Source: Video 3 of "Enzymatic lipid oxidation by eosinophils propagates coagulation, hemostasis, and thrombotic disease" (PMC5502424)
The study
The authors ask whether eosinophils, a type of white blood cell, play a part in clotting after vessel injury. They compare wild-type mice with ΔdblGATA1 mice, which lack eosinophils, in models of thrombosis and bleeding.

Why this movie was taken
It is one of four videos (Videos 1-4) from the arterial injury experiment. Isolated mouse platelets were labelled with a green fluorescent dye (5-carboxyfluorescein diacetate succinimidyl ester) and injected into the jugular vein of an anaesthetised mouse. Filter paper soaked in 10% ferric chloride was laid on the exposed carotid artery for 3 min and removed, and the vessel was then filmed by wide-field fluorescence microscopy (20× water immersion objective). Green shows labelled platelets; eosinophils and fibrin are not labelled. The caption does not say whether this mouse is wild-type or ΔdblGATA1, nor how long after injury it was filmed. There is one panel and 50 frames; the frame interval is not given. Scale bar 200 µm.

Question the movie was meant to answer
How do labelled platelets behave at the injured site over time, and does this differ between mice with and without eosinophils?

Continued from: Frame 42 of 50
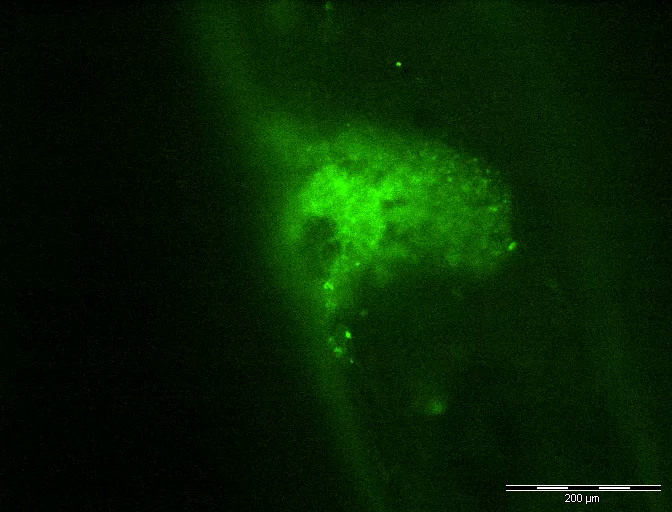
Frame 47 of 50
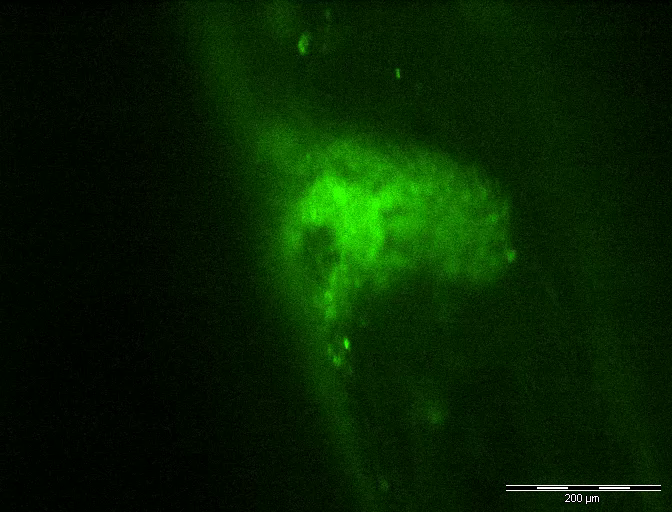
Labelled platelet aggregates are still moving in the blood around a thrombus that keeps its mass. A thin, broken track about 80 µm long runs along the outer shoulder one frame before the current one, then vanishes without leaving an added deposit. It was probably one or more platelets skimming the surface. In the current frame, an elongated aggregate about 25 µm long appears in the lumen well beyond the shoulder. Vessel motion did not bring it into view, since that spot was already visible and empty one frame earlier. It probably arrived in the blood or came loose nearby. Its shape is partly motion smear, as the bound speck is stretched too, and whether it has adhered is unresolved.

The core, rim aggregate, trailing deposits, lumen speck and blurred clump end about 12 µm away together, so they remain bound. The shoulder loses its graininess just as the vessel jumps, which fits smear and defocus rather than platelet loss. Traffic therefore continues without visible net growth.

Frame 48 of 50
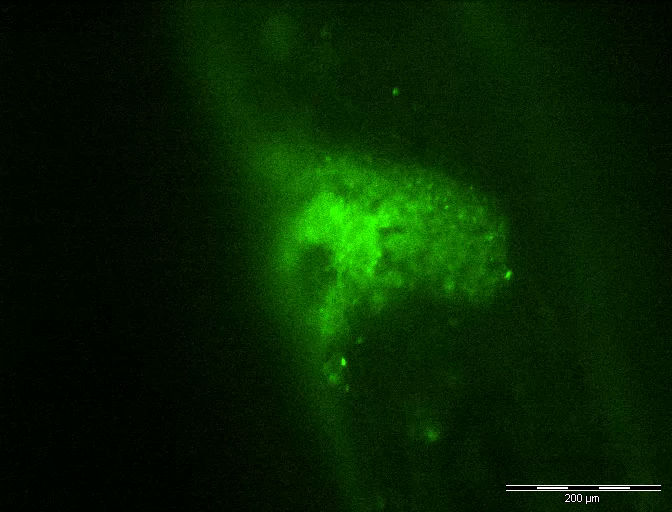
The thrombus stays bound as one body, while aggregates in the lumen beyond the shoulder fail to stay. The vessel's shift should have left the elongated aggregate that had just appeared well within view, yet its expected place is empty. The nearby lumen speck is now rounder and crisper, so defocus is an unlikely explanation. The same shift also exposes the sites where a bright cluster lay at frames 34 and 41, and they too are empty, so that cluster was not a lasting wall deposit either. All three sightings could be one drifting aggregate or several, in transit or held by bonds too few to resist the moving blood. A much fainter spot beside the aggregate's site moves with the vessel and is probably wall-bound.

The dense core, cleft, rim aggregate, trailing deposits, lumen speck and blurred clump all shift about 25 µm together, which fits stable integrin-mediated cohesion. Shoulder platelets regain their graininess as the strip below the pocket blurs. This supports the earlier view that they had been hidden by smear and defocus rather than lost. No new streak appears, and the thrombus edge shows no net growth or shedding.

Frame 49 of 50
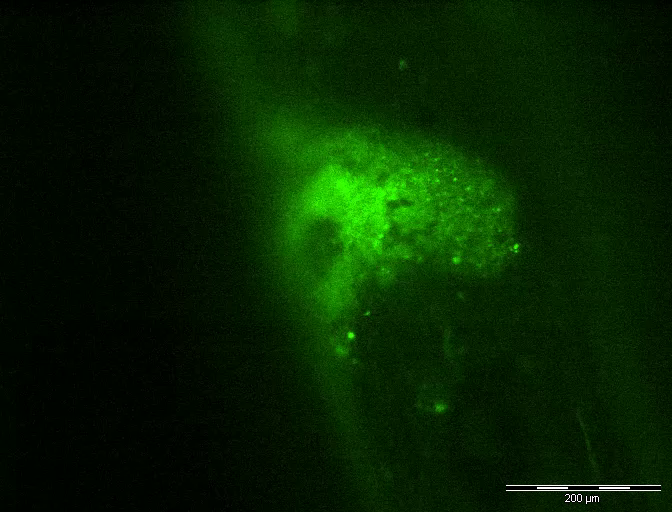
Labelled platelets are still travelling through the lumen on the trailing-deposit side of the clot, so flow there has probably not stopped. A thin track about 85 µm long appears toward the far wall, roughly parallel to the vessel, and a fainter streak about 40 µm long appears between the thrombus and the blurred clump. Neither was present one frame earlier at the matching sites. They are best read as platelets or small aggregates carried along during the exposure, perhaps through a path left open beside the clot, though direction and speed remain unknown.

The thrombus itself neither grows nor sheds visibly. The core, rim aggregate, trailing deposits, lumen speck and blurred clump all shift about 36 µm together, as bound platelets would. With less smear, the rim aggregate resolves into several spots, probably a few adherent platelets or microaggregates rather than one body breaking up. The sharper shoulder platelets and cleft reflect focus, since the speck and wall-side strip blur.

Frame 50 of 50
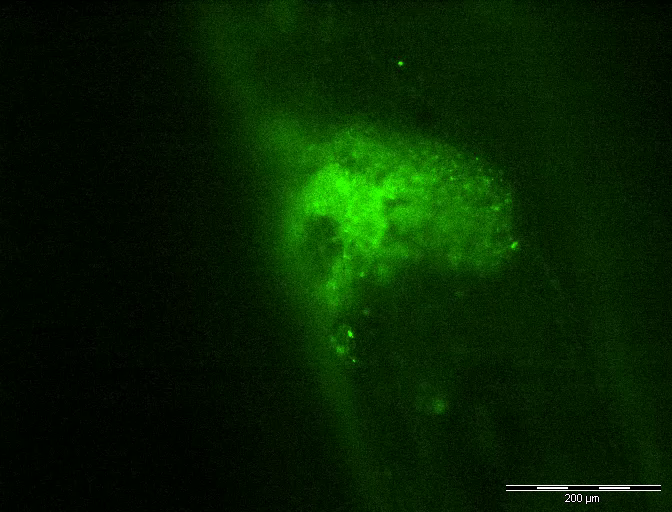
The thrombus ends the movie as it began, a cohesive platelet mass fixed to the wall with no clear net growth, while labelled platelets probably still pass in the blood. Both streaks on the trailing-deposit side are gone although the vessel moved only about 2 µm, so vessel motion did not hide them. They leave no visible deposit, as expected for platelets in transit. A very faint line beyond the rim aggregate is too weak to count as flow.

Core, rim aggregate, trailing deposits, lumen speck and blurred clump keep their layout, and the area and brightness of the mass stay within about 2% of their early values. Inner shoulder platelets blur as the lumen speck sharpens, so focus explains the change in texture. Faint material in the pocket again supports a loosely populated recess.

Across the movie, firmly bound platelets outlasted weakly held late arrivals, suggesting little lasting capture of labelled platelets. The vessel has made only about eight breathing-like swings, so this probably describes seconds, too short to judge whether the clot is still slowly growing. Unlabelled platelets, fibrin and eosinophils remain invisible, and without the genotype or a comparison mouse, this movie cannot show whether eosinophils mattered.

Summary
Damaged arterial wall captures platelets, which activate and bind one another, in other work through von Willebrand factor, collagen, ADP, thromboxane and integrin αIIbβ3, while thrombin makes stabilising fibrin. Here, a labelled platelet mass about 300 µm across is already present at frame 1, so its initiation and growth were missed. From frames 1 to 50 its dense core, cleft, platelet-poor pocket, rim aggregates and trailing wall deposits keep their arrangement, consistent with cohesive bonds, and its area and brightness change by less than about 2%. The whole vessel swings by up to about 45 µm and back every six or seven frames (frames 2, 8, 14, 21, 28, 34, 41 and 48), probably with breathing. Focus also alternates between the shoulder and the wall side about every four frames, perhaps with the arterial pulse, and explains most changes in graininess.

Around this stable mass, labelled platelets or small aggregates remain mobile. Brief tracks appear at frames 1, 10, 16-18, 22 and 49, among others, probably in residual flow. Clumps reach the shoulder around frames 19-21 and 25-27. The first is gone by frame 22; the second, or its replacement, slows, jumps, swings and is gone by frame 37. The mass shows no clear net growth or shedding. No frame interval is given, but if the swings are breaths, the clip spans only about eight of them, probably seconds.

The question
The movie answers the first part only partly. Established platelets stay bound (compare frames 1, 14, 27, 41 and 50), while passing platelets and weakly held clumps add no clear bulk (frames 19-22, 25-37 and 49-50). It does not show how fast the thrombus formed, whether it was still growing over minutes, whether the artery later occluded, or whether unlabelled platelets were joining.

It does not answer the second part at all. The genotype is unstated, eosinophils are unlabelled, and there is no comparison mouse. The companion movies also begin with thrombi already formed, and one (Video 4) has a sparser deposit with many streaks along the vessel, but without genotypes and matched times these differences cannot be assigned to eosinophils.

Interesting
1. Shoulder clumps drift, slow, reverse and disappear (frames 19-22 and 25-37). The first sped up, from about 24 to 47 µm per frame; the second slowed from about 20 to 3 µm per frame, then jumped 13 µm. An eddy beside the clot may carry some, while few, short-lived bonds hold others. I am fairly sure of the movement, but not of its cause or each clump's identity. Faster confocal imaging with flow tracers, with P-selectin labelling and partial αIIbβ3 blockade, could separate these.

2. A platelet-poor pocket persists beside the dense core, sometimes containing faint labelled spots (frames 8, 16 and 50). It may hold red cells, leukocytes, fibrin or unlabelled host platelets. I am confident that it persists, but unsure of its contents. Labelling all platelets, fibrin and cell types, then sectioning, would test this.

3. A bright lumen speck appears at frame 17, just beyond the bright end of the frame 16 track, drifts about 40 µm in one direction, away from the thrombus, and is gone from frame 31 on, while its smaller neighbour stays fixed throughout. It may have slipped along the wall on failing bonds, or floated in nearly still blood. I am confident of the drift and loss, less so of attachment. Volumetric imaging with von Willebrand factor and fibrin labels, plus flow tracers, could decide.

